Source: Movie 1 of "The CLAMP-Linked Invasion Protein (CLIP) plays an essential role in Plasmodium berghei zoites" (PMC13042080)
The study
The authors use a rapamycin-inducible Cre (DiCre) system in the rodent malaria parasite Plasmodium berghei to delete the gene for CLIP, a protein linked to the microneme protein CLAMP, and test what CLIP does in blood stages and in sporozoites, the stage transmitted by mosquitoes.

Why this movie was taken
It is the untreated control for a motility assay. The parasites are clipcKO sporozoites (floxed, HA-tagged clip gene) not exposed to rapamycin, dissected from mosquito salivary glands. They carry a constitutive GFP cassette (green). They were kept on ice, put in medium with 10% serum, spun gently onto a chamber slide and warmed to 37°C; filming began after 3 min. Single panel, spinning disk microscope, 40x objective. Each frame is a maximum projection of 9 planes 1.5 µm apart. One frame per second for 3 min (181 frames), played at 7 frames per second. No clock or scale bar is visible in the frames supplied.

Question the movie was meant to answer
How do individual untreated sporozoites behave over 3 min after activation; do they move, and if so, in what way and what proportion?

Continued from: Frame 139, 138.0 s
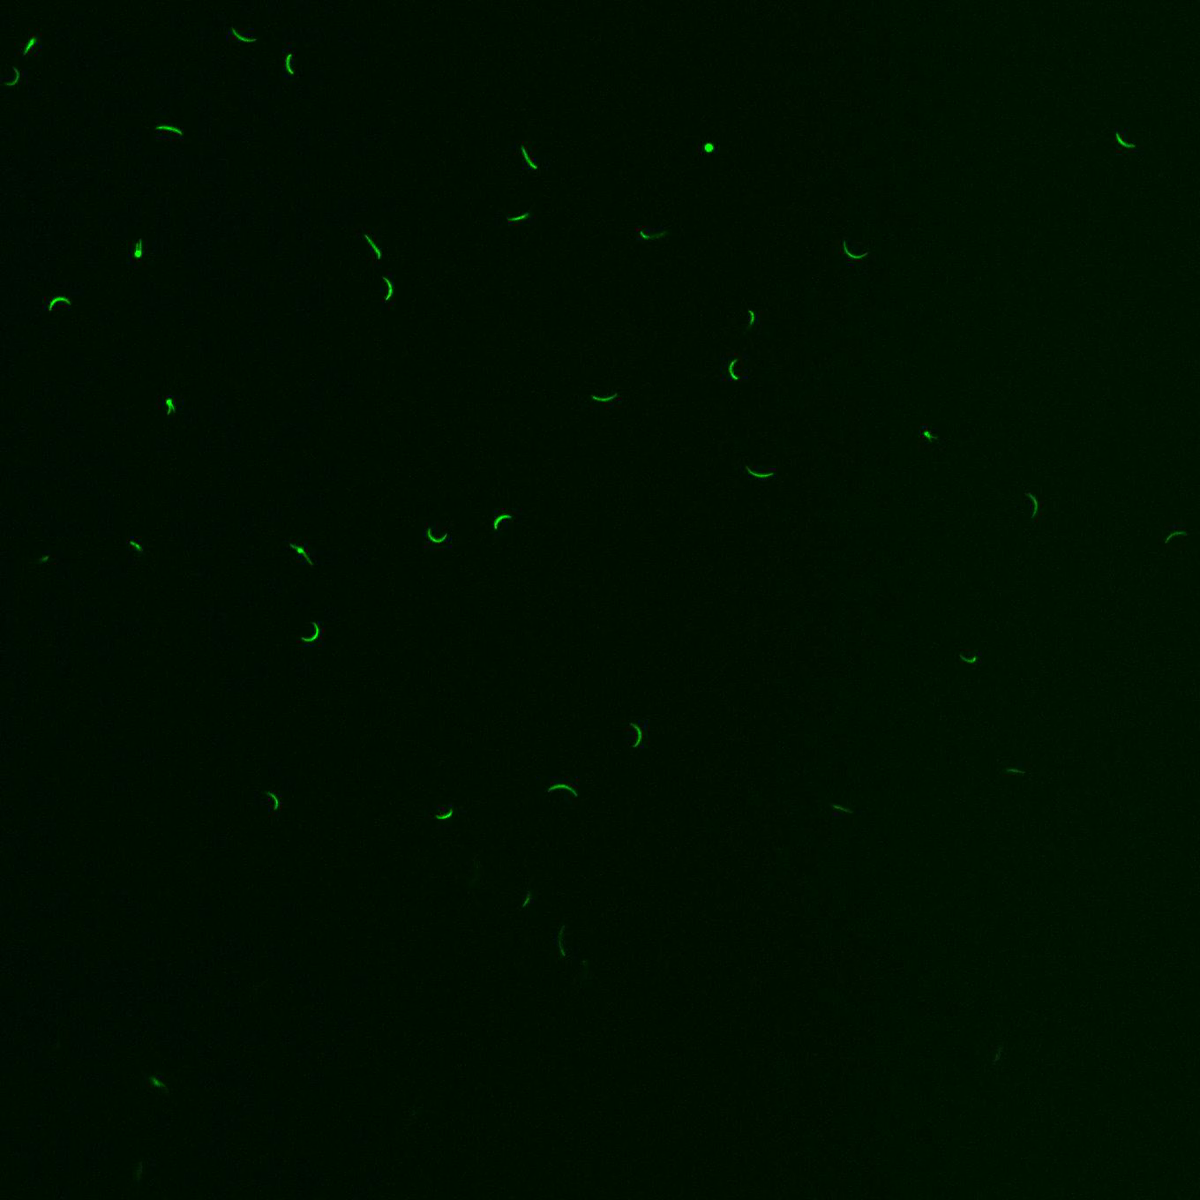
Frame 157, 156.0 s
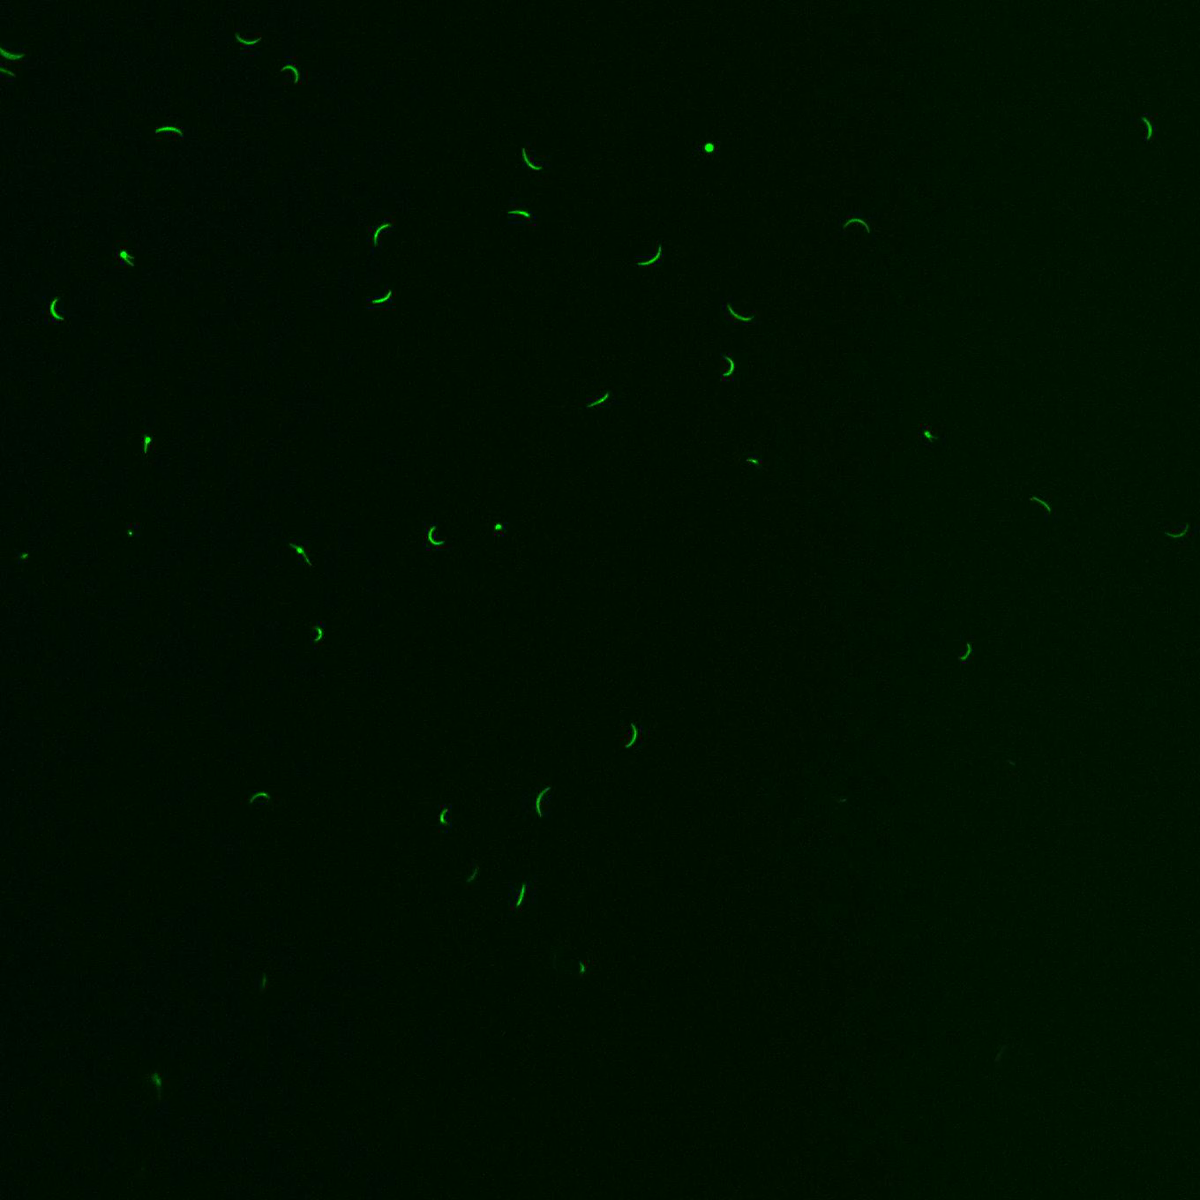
Gliding persists in about a dozen of some 38 visible sporozoites, still nearly a third, but even the fastest cells can lose traction late. The tight circler below the adjacent pair makes just over one counterclockwise lap by 147 s, then foreshortens and stops by 150 s. It probably lifted part of its body, although lingering adhesion could also contribute. The circler near the left edge covers about two and a quarter laps in 18 s, so the medium is not limiting motor output.

The pair's left cell makes about one and three quarter laps. Its long-stalled partner shortens by 147 s and is a point by 156 s, so its hold had loosened along much of its length, probably leaving one pole attached.

The lower wide-arc neighbour sweeps three quarters of a lap by 147 s, then nearly halts. The upper regains its bend by 141 s, slides about half a body length along a clockwise arc and stops again.

A two-armed stub travels over a body length, supporting traction through a small contact. Another cell, reared to a point until 143 s, lengthens by 147 s and from about 152 s turns clockwise, perhaps after settling on its opposite side.

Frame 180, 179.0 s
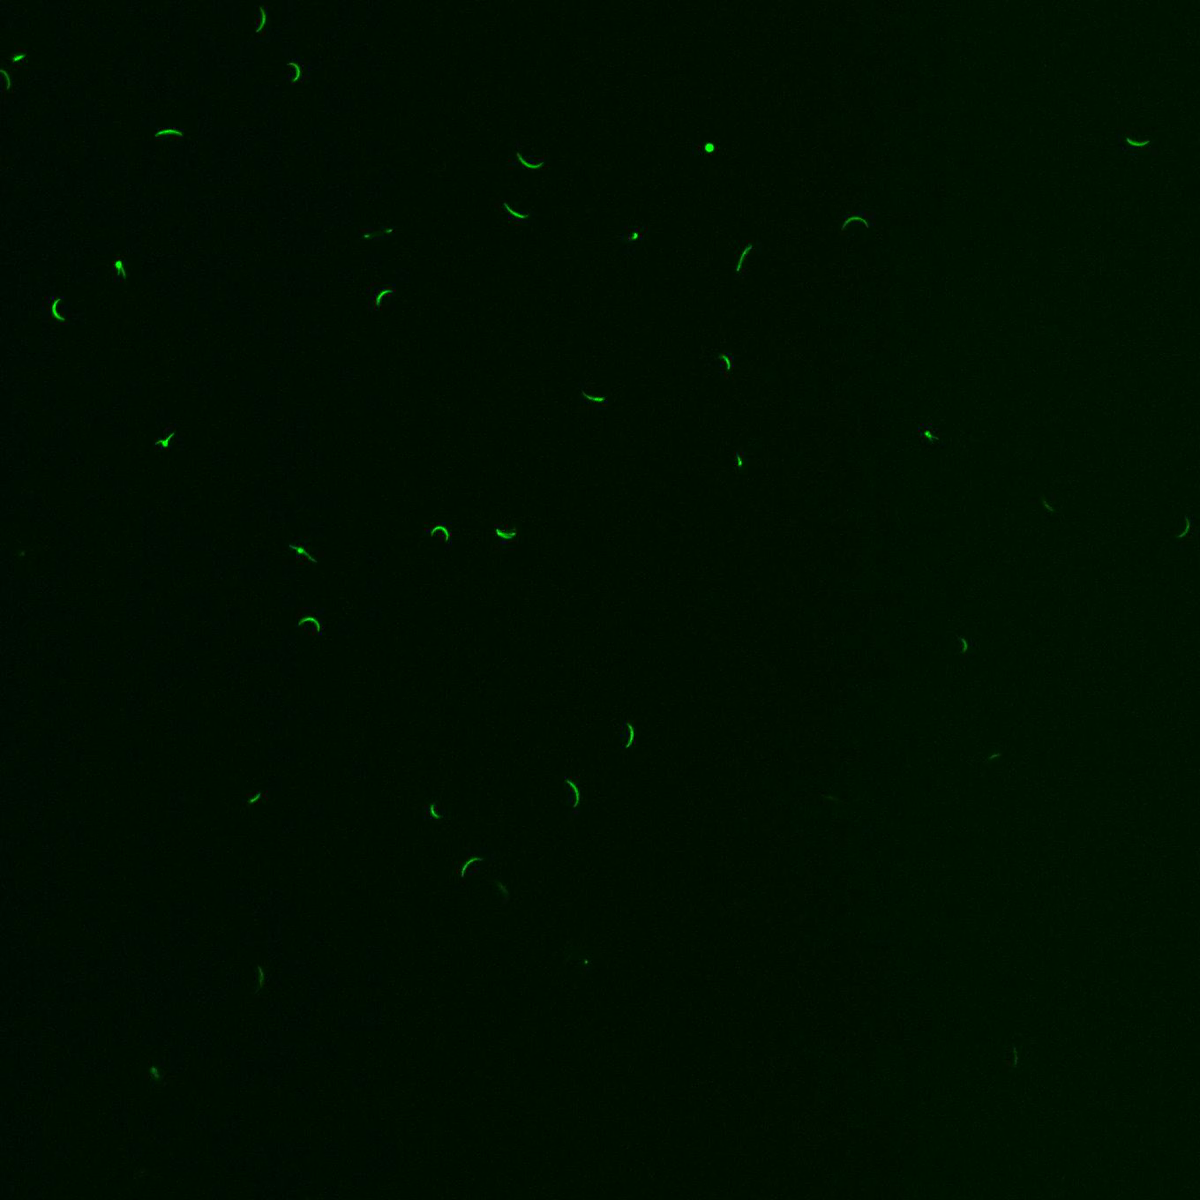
The sporozoites' motors still work after three minutes, but fewer are running: ten to twelve of some 40 visible glide in this interval, about a quarter. The circler near the left edge makes about three counterclockwise laps in 23 s, the adjacent pair's left cell more than two and a half, its recovery now complete, and the wide-arc cell that started at 118 s about one and a half.

Two parasites that circled counterclockwise earlier and then foreshortened now turn the other way. One covers about two thirds of a clockwise lap and the other about a third by 170 s, before each shrinks to a point. They probably settled on their opposite sides, which would mirror the path without reversing the motor.

The pair's right cell stays a point until about 168 s, then lengthens into a crescent by 179 s, so its loss of full-length contact was reversible. The tight circler below lengthens by 164 s but then turns only about an eighth of a lap; lying down again did not restore its speed. The upper wide-arc neighbour dims in the middle until only its two ends show, as if its body arched above the imaged depth while both ends held. A two-armed stub travels over a body length along a counterclockwise arc, strengthening the case for traction through a small contact.

Because individuals switch states, any momentary share underestimates how many can glide. The round body never moves.

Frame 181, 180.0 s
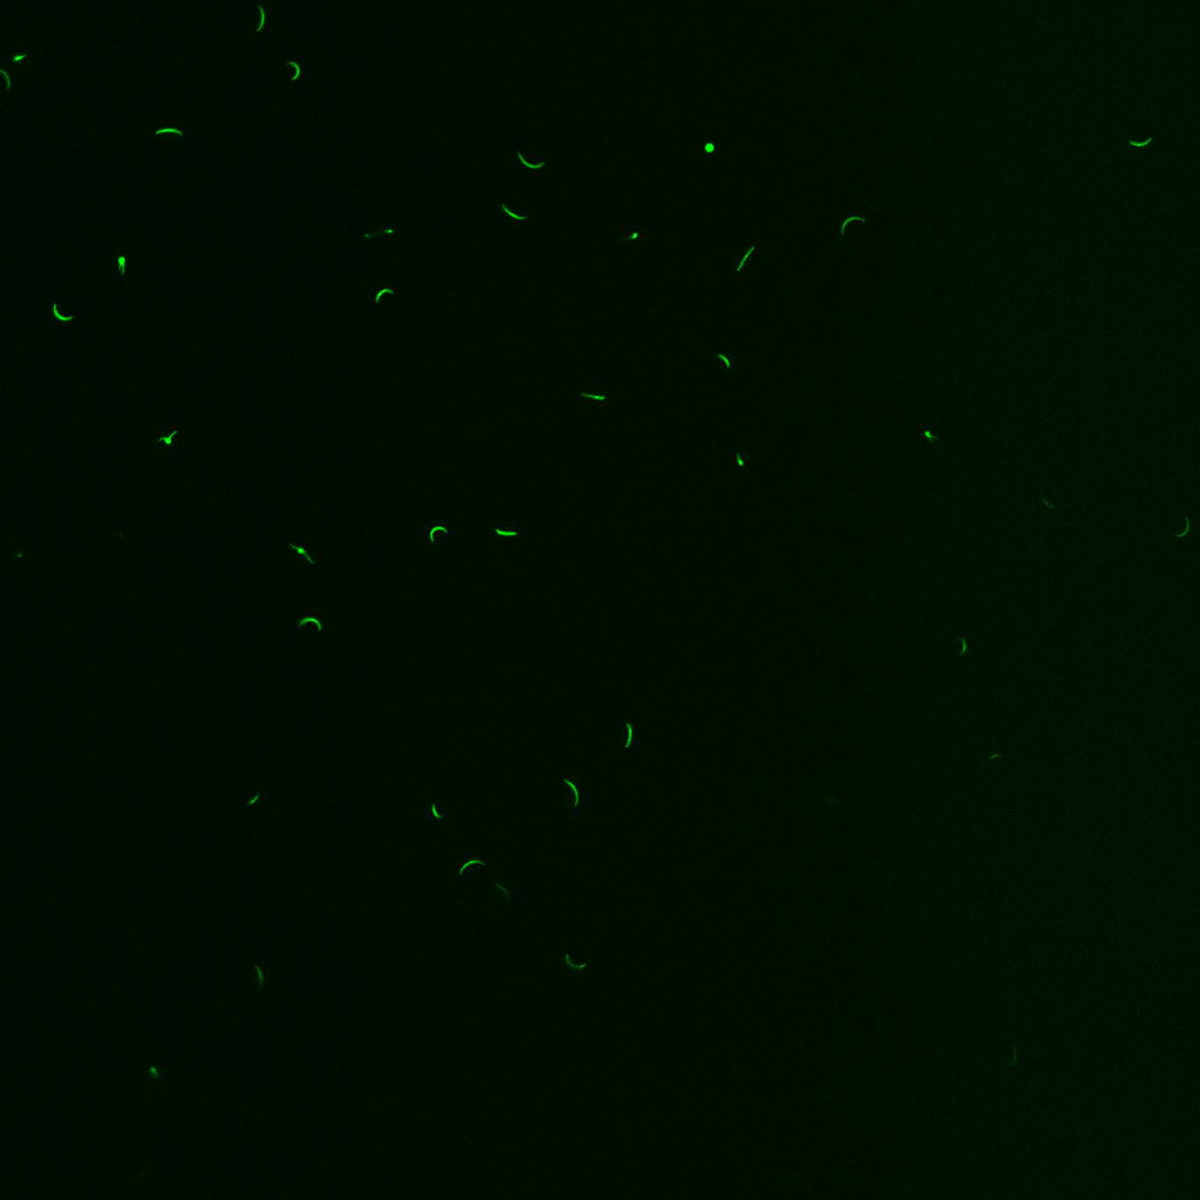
The untreated sporozoites are still gliding when filming ends. In this last second, the circler near the left edge and the left cell of the adjacent pair each turn about an eighth of a lap counterclockwise, matching their recent average speed, so neither motor is fading. Two wide-arc cells also advance, while the tight circler below the pair barely shifts.

Posture can change within a second. A parasite near the bottom, a point for at least 8 s, becomes a full crescent, probably swinging down from one attached pole. The pair's right cell flattens from a crescent to a bar, probably rolling onto its edge, so its return to side-on contact was not yet stable.

The baseline is therefore about a quarter to a third gliding at any moment, somewhat fewer near the end, mostly counterclockwise and with frequent reversible stalls. A role for CLIP can only be judged against rapamycin-treated parasites.

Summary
Salivary gland sporozoites glide by myosin A pulling actin-linked adhesins rearward, as known from other work; their curved, chiral bodies turn that thrust into circles. About 45 GFP-filled parasites are present at 0 s, many already lying as crescents. About a quarter glide counterclockwise within 7 s. A quarter to a third are then gliding at any moment until about 156 s, and a fifth to a quarter in the last 25 s.

Traction is intermittent within cells. In the adjacent pair, the left cell stalls from about 33 s, tilts, creeps by 85 s and circles again by 103 s, stalling once more from 112 s before recovering. The right cell flattens and reverses its curve at 76–77 s, stops, shrinks to a point by 156 s and lies down again by 179 s. The circler near the left edge is still until 21 s, then laps without a break to the end; another crescent starts only at 118 s. So gliders are recruited and lost throughout. Other parasites rear up, roll, fade or settle, so attachment is reversible. Stalls may reflect adhesions that release late, as strong adhesion slows gliding in other work (PMC12884444), or contact by the wrong face; neither adhesions nor motor activity was imaged directly.

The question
Yes, untreated sporozoites move, mainly by counterclockwise circular gliding, on tight or wider arcs, with pauses. Others swing on one attached end, tilt, detach or stay still; the round body never travels.

The movie answers the manner of movement clearly: 0–7 s, 85–103 s and 156–179 s show it best. It answers the proportion less exactly. A quarter to a third glide at most moments, but because cells switch state, about twenty parasites, roughly 40%, complete at least half a lap at some time. That is close to the 43.5% circular gliders reported for untreated clampcKO sporozoites (PMC10047546). Cells crossing edges or leaving focus make it approximate. The movie alone cannot show what CLIP does; in the companion movie of rapamycin-treated parasites none of about 19 glides, though one movie per condition cannot exclude other differences.

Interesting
First, neighbours stall and recover independently, exchanging roles between 73 and 103 s. This could mean adhesion turnover is controlled locally in each cell, or that a roll puts the wrong side down, as the right cell's reversal at 76–77 s suggests. The behaviour is clear; the cause is a guess. Reflection interference or traction-force imaging, with actin-modulating drugs, could separate trapped adhesions from lost thrust.

Second, two-armed, bright-centred stubs travel, one over a body length between 138 and 156 s. They may be tilted parasites pulling through a small contact, so full-length contact may not be necessary; two joined parasites are an alternative. Travel is fairly certain, structure is not. Fast volumetric imaging with membrane and nuclear labels would tell.

Third, a few parasites turn clockwise after straightening or rearing to a point. The clearest had circled counterclockwise, stood as a point until 143 s, then covered most of a clockwise lap between 152 and 170 s. Settling on the opposite side could mirror the usual path. Confidence is high for that turn, low for the cause. An apical marker with three-dimensional tracking would distinguish flipping from backward movement.

